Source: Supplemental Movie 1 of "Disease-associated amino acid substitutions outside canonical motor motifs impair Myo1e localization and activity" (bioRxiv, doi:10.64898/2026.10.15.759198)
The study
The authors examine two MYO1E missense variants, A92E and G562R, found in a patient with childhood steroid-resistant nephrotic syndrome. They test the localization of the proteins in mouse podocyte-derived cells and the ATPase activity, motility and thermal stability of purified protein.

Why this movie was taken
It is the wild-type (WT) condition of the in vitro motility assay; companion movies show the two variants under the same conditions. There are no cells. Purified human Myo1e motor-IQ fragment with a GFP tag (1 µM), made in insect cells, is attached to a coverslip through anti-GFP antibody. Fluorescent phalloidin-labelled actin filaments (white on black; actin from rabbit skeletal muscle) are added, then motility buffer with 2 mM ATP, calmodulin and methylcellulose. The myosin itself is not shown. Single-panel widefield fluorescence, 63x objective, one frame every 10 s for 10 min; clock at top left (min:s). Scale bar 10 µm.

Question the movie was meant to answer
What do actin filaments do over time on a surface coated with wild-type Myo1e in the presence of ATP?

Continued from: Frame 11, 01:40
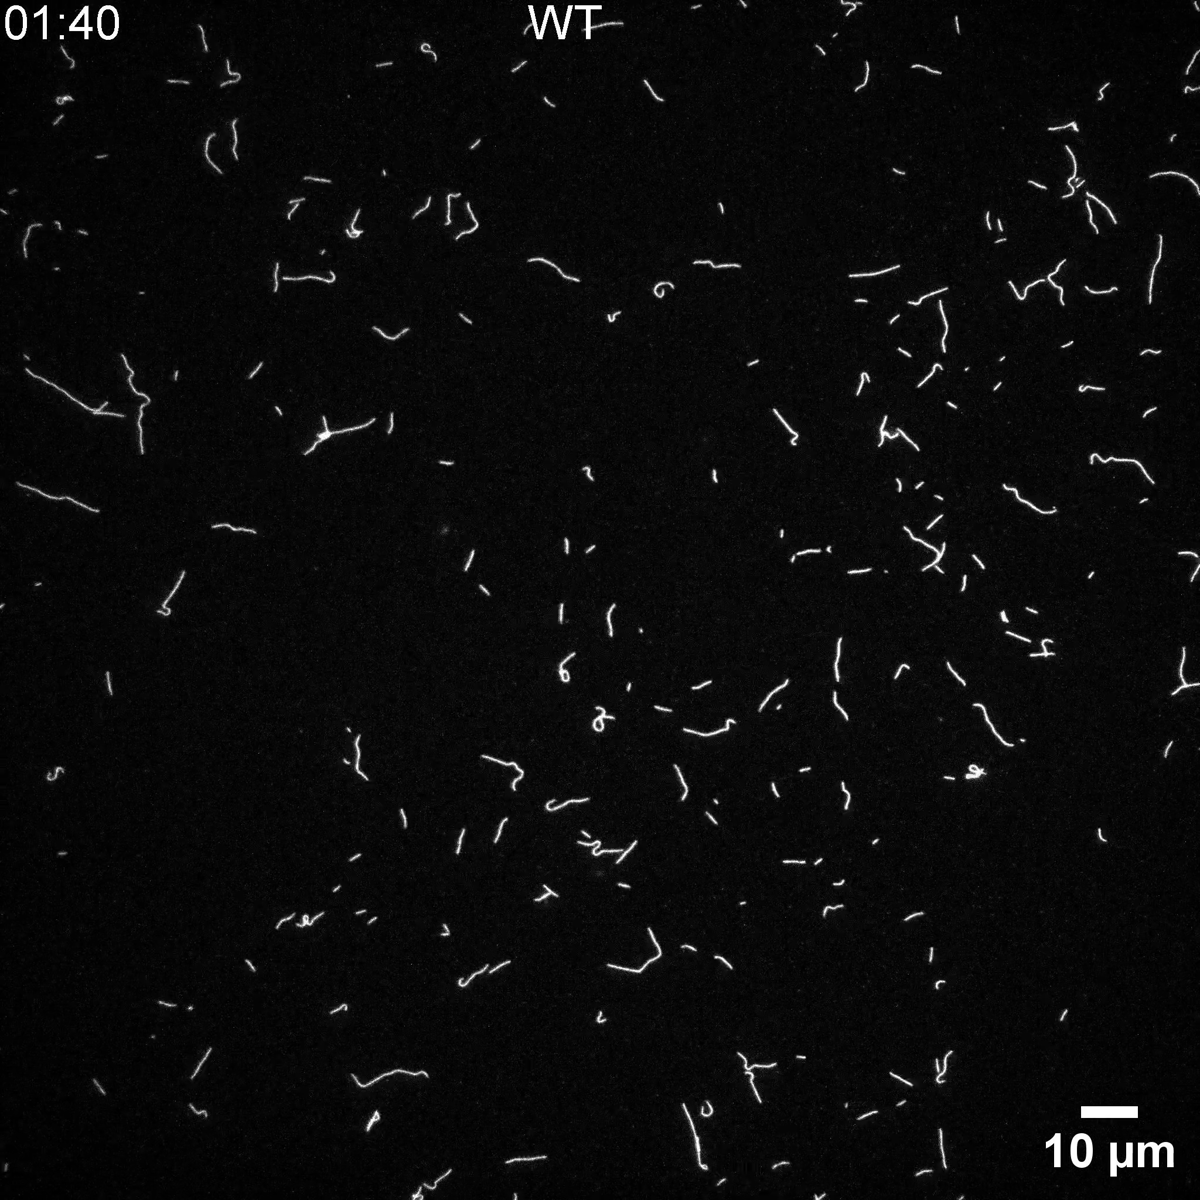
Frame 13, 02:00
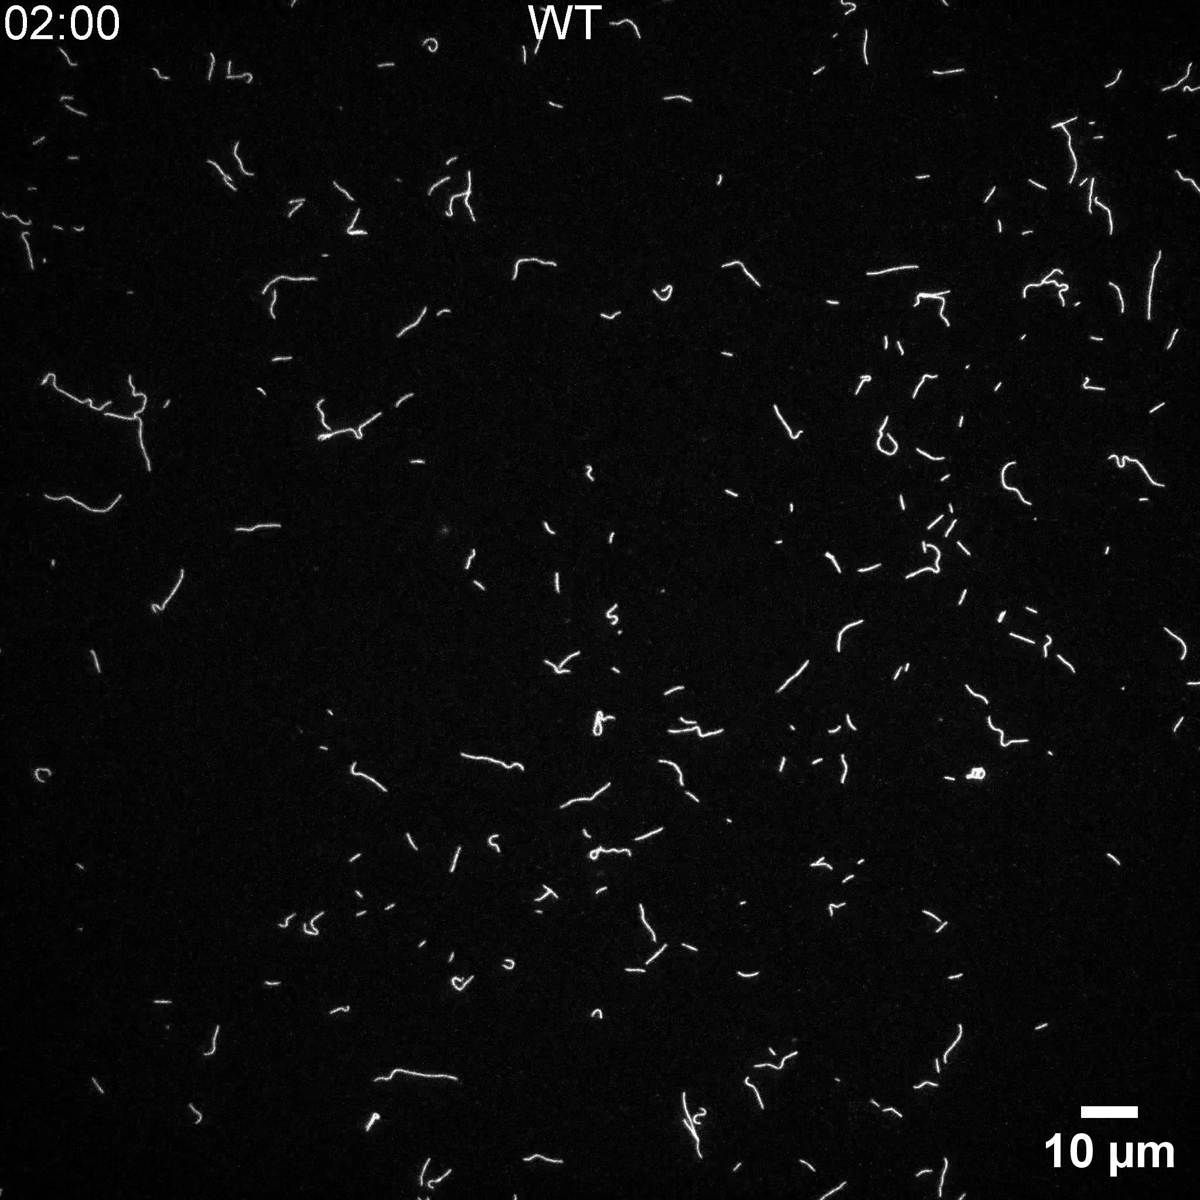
Wild-type Myo1e holds its gliding rate: two filaments on the left and lower left advance about 4–5 µm in 20 s, typical of free filaments, while the straight filament in the upper middle advances about 3 µm.

Breakage at bends now has better support. In the lower center, an isolated angled filament glides upward and separates at its turns into a long piece about 6–7 µm long and two shorter ones. Right of center, one short filament is straight at 01:40, hooked at 01:50 and a pair of pieces by 02:00. With no crossing partner visible, uncrossing is unlikely. Motors probably concentrate strain at bends, with light damage possibly helping. A second short filament nearby only imitates this: two filaments come together by 01:40, look like one bent filament at 01:50 and part again by 02:00.

The left-edge filament that had straightened becomes wavy again: its rear advances about 5 µm but its front only about half that, where it meets another filament. That crossing, or a local stuck site, probably resists the motors. In contrast, the unwinding hook in the lower center straightens and glides away, so its obstruction has been released.

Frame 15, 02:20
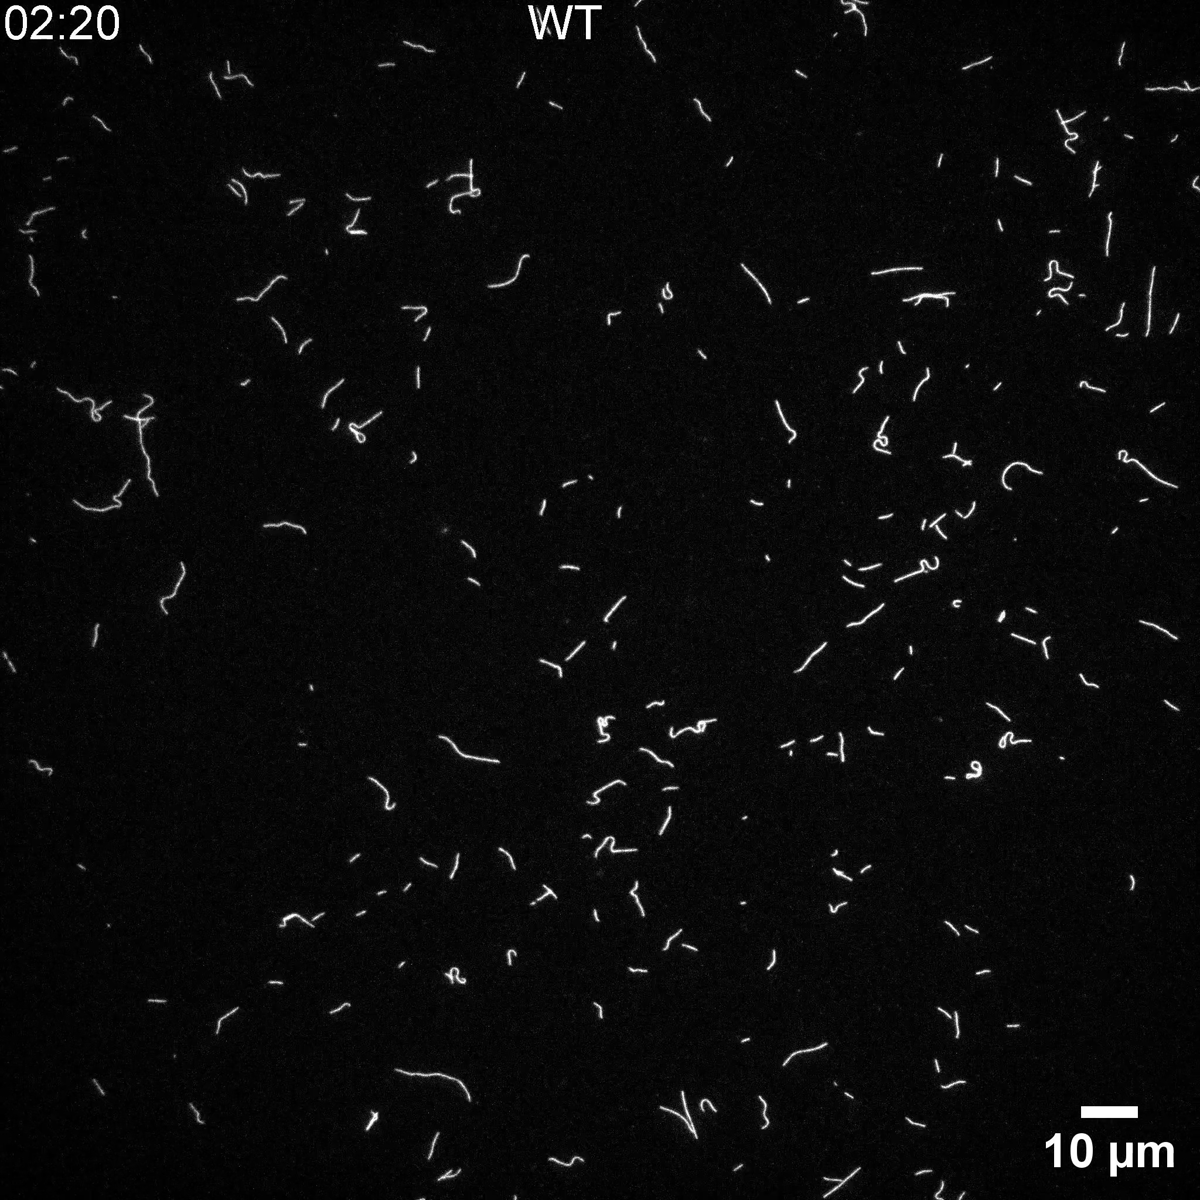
Wild-type Myo1e continues to glide actin at about 0.2 µm/s. Two parallel filaments right of center each advance roughly 4–5 µm, so ATP-driven cycling has not visibly slowed.

Where a filament is held probably decides its shape. Near the upper right edge, one filament's lower end is drawn up about 5 µm while its top gains about 2 µm, crosses a short filament and then stops, so the shaft folds; on the left, another gains a tight kink as its rear outruns its front. Motors behind a blocked front push actin into compression. By contrast, a straight filament in the upper right creeps only about 1 µm without buckling. Its rear may be held while motors ahead keep it taut, or few active heads may engage it.

At upper left, a touching pair parts as one filament glides leftward and the other down and rightward, favouring uncrossing over breakage. The left-edge filament crumples further beside its crossing while the vertical filament there glides on, consistent with local obstruction rather than general motor failure.

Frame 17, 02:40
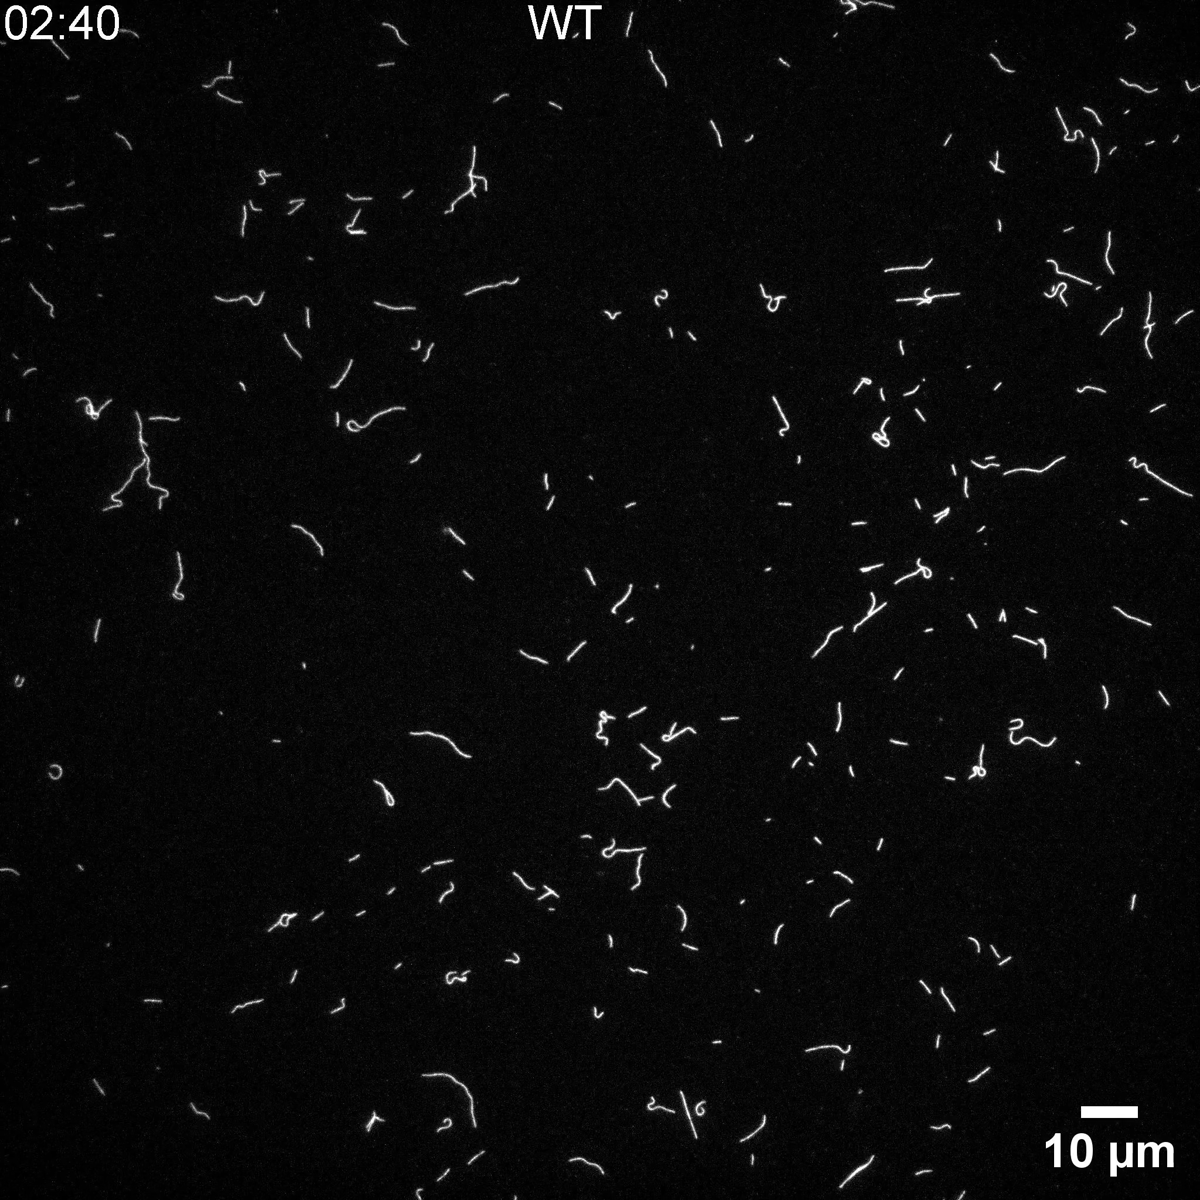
Wild-type Myo1e still turns over ATP at full pace. Unobstructed filaments in the lower left, left of center and at right each glide about 5 µm in different directions, near 0.25 µm/s, at the fast end of what free filaments have shown so far.

The motors keep switching filaments between sliding and buckling. In the upper middle, an 8 µm straight filament folds into a coil within 20 s as its rear advances about 5 µm against a front that barely moves. At far left, a short wavy filament closes into a ring about 2 µm across. In contrast, a C-shaped filament right of center opens as its right end advances, and a hooked one in the upper left straightens while gliding left, probably because a held segment let go.

Near the bottom, the V separates: a hooked filament moves left while the straight arm stays put. This favours uncrossing over breakage and suggests that local binding, perhaps inactive heads, holds the straight one.

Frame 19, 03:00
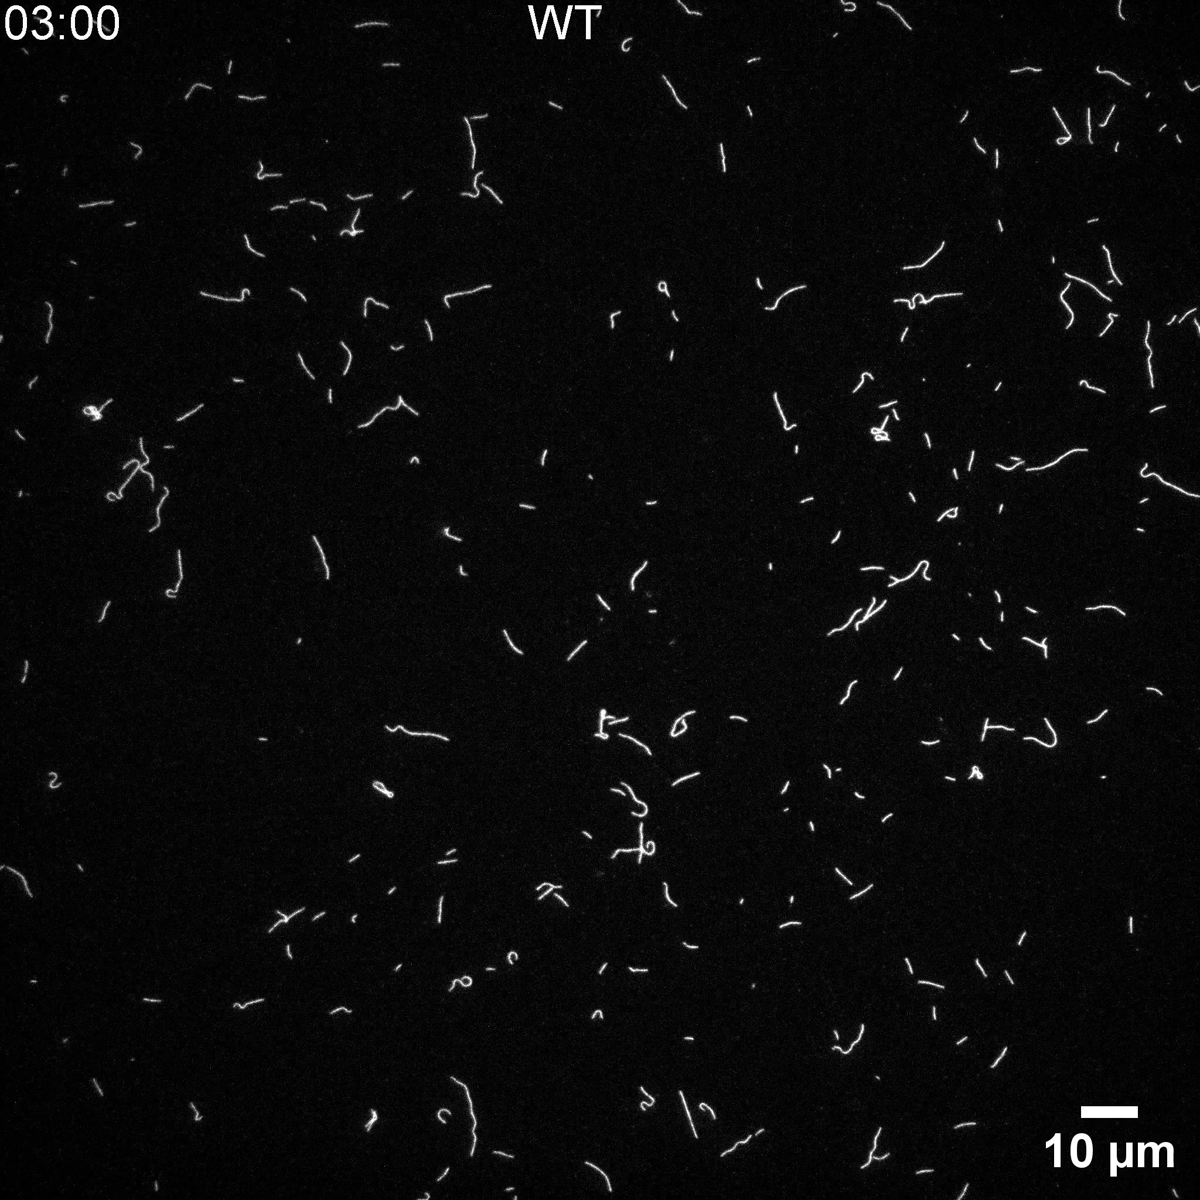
Wild-type Myo1e still glides free actin at about 0.2 µm/s after three minutes: two long filaments left of center each advance roughly 4–5 µm, one downward and one leftward, with no sign of ATP running short.

Several buckled filaments now relax. The small ring at far left opens into an S, a coil in the upper right pays out into a gentle wave, and the C-shaped filament in the lower center straightens as it moves off. Once a holding contact lets go, motors and actin's own stiffness probably unbend it together. Yet a hooked filament in the lower left curls into a tight loop, so blocking continues elsewhere.

Right of center, a knot loses its straight tail, which glides up about 5 µm and crosses another filament. Either motor strain broke it or two entangled filaments parted.

The straight filament near the bottom stays put, as does a short one in the center while its neighbour glides away. This points to local anchoring, perhaps by inactive heads.

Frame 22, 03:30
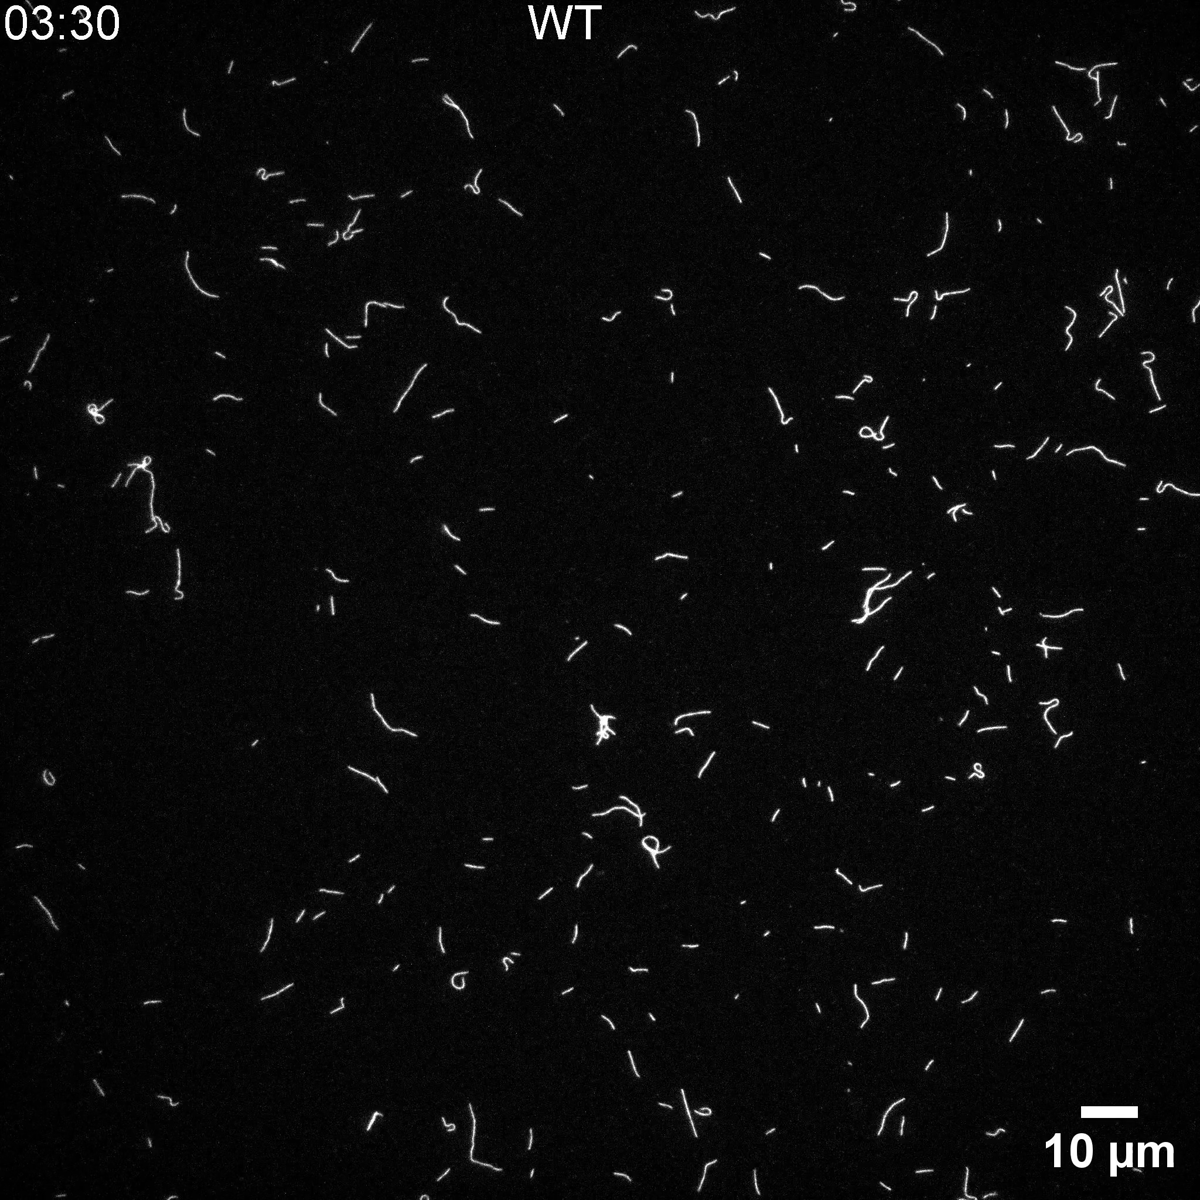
Wild-type Myo1e keeps gliding actin at 0.2–0.25 µm/s: two long filaments at right each advance about 7 µm in 30 s, so the motors still show no sign of fatigue or ATP shortage.

Obstruction now involves several filaments at once. Right of center, a hooked filament straightens and slides into its neighbours, which gather into a denser, partly aligned cluster; in the center, another drives into an existing knot and packs it tighter. Each trapped filament probably becomes an obstacle for the next. The tailless motor fragment should not cross-link actin, but crowding by methylcellulose may favour side-by-side contact.

Release also continues. The tight loop formed earlier in the lower left unfolds and glides away, and in the upper left a long filament leaves a tangle upward while a shorter one leaves in the opposite direction. The S at far left closes into a ring again, while the straight filament near the bottom still stays put, consistent with persistent anchoring.

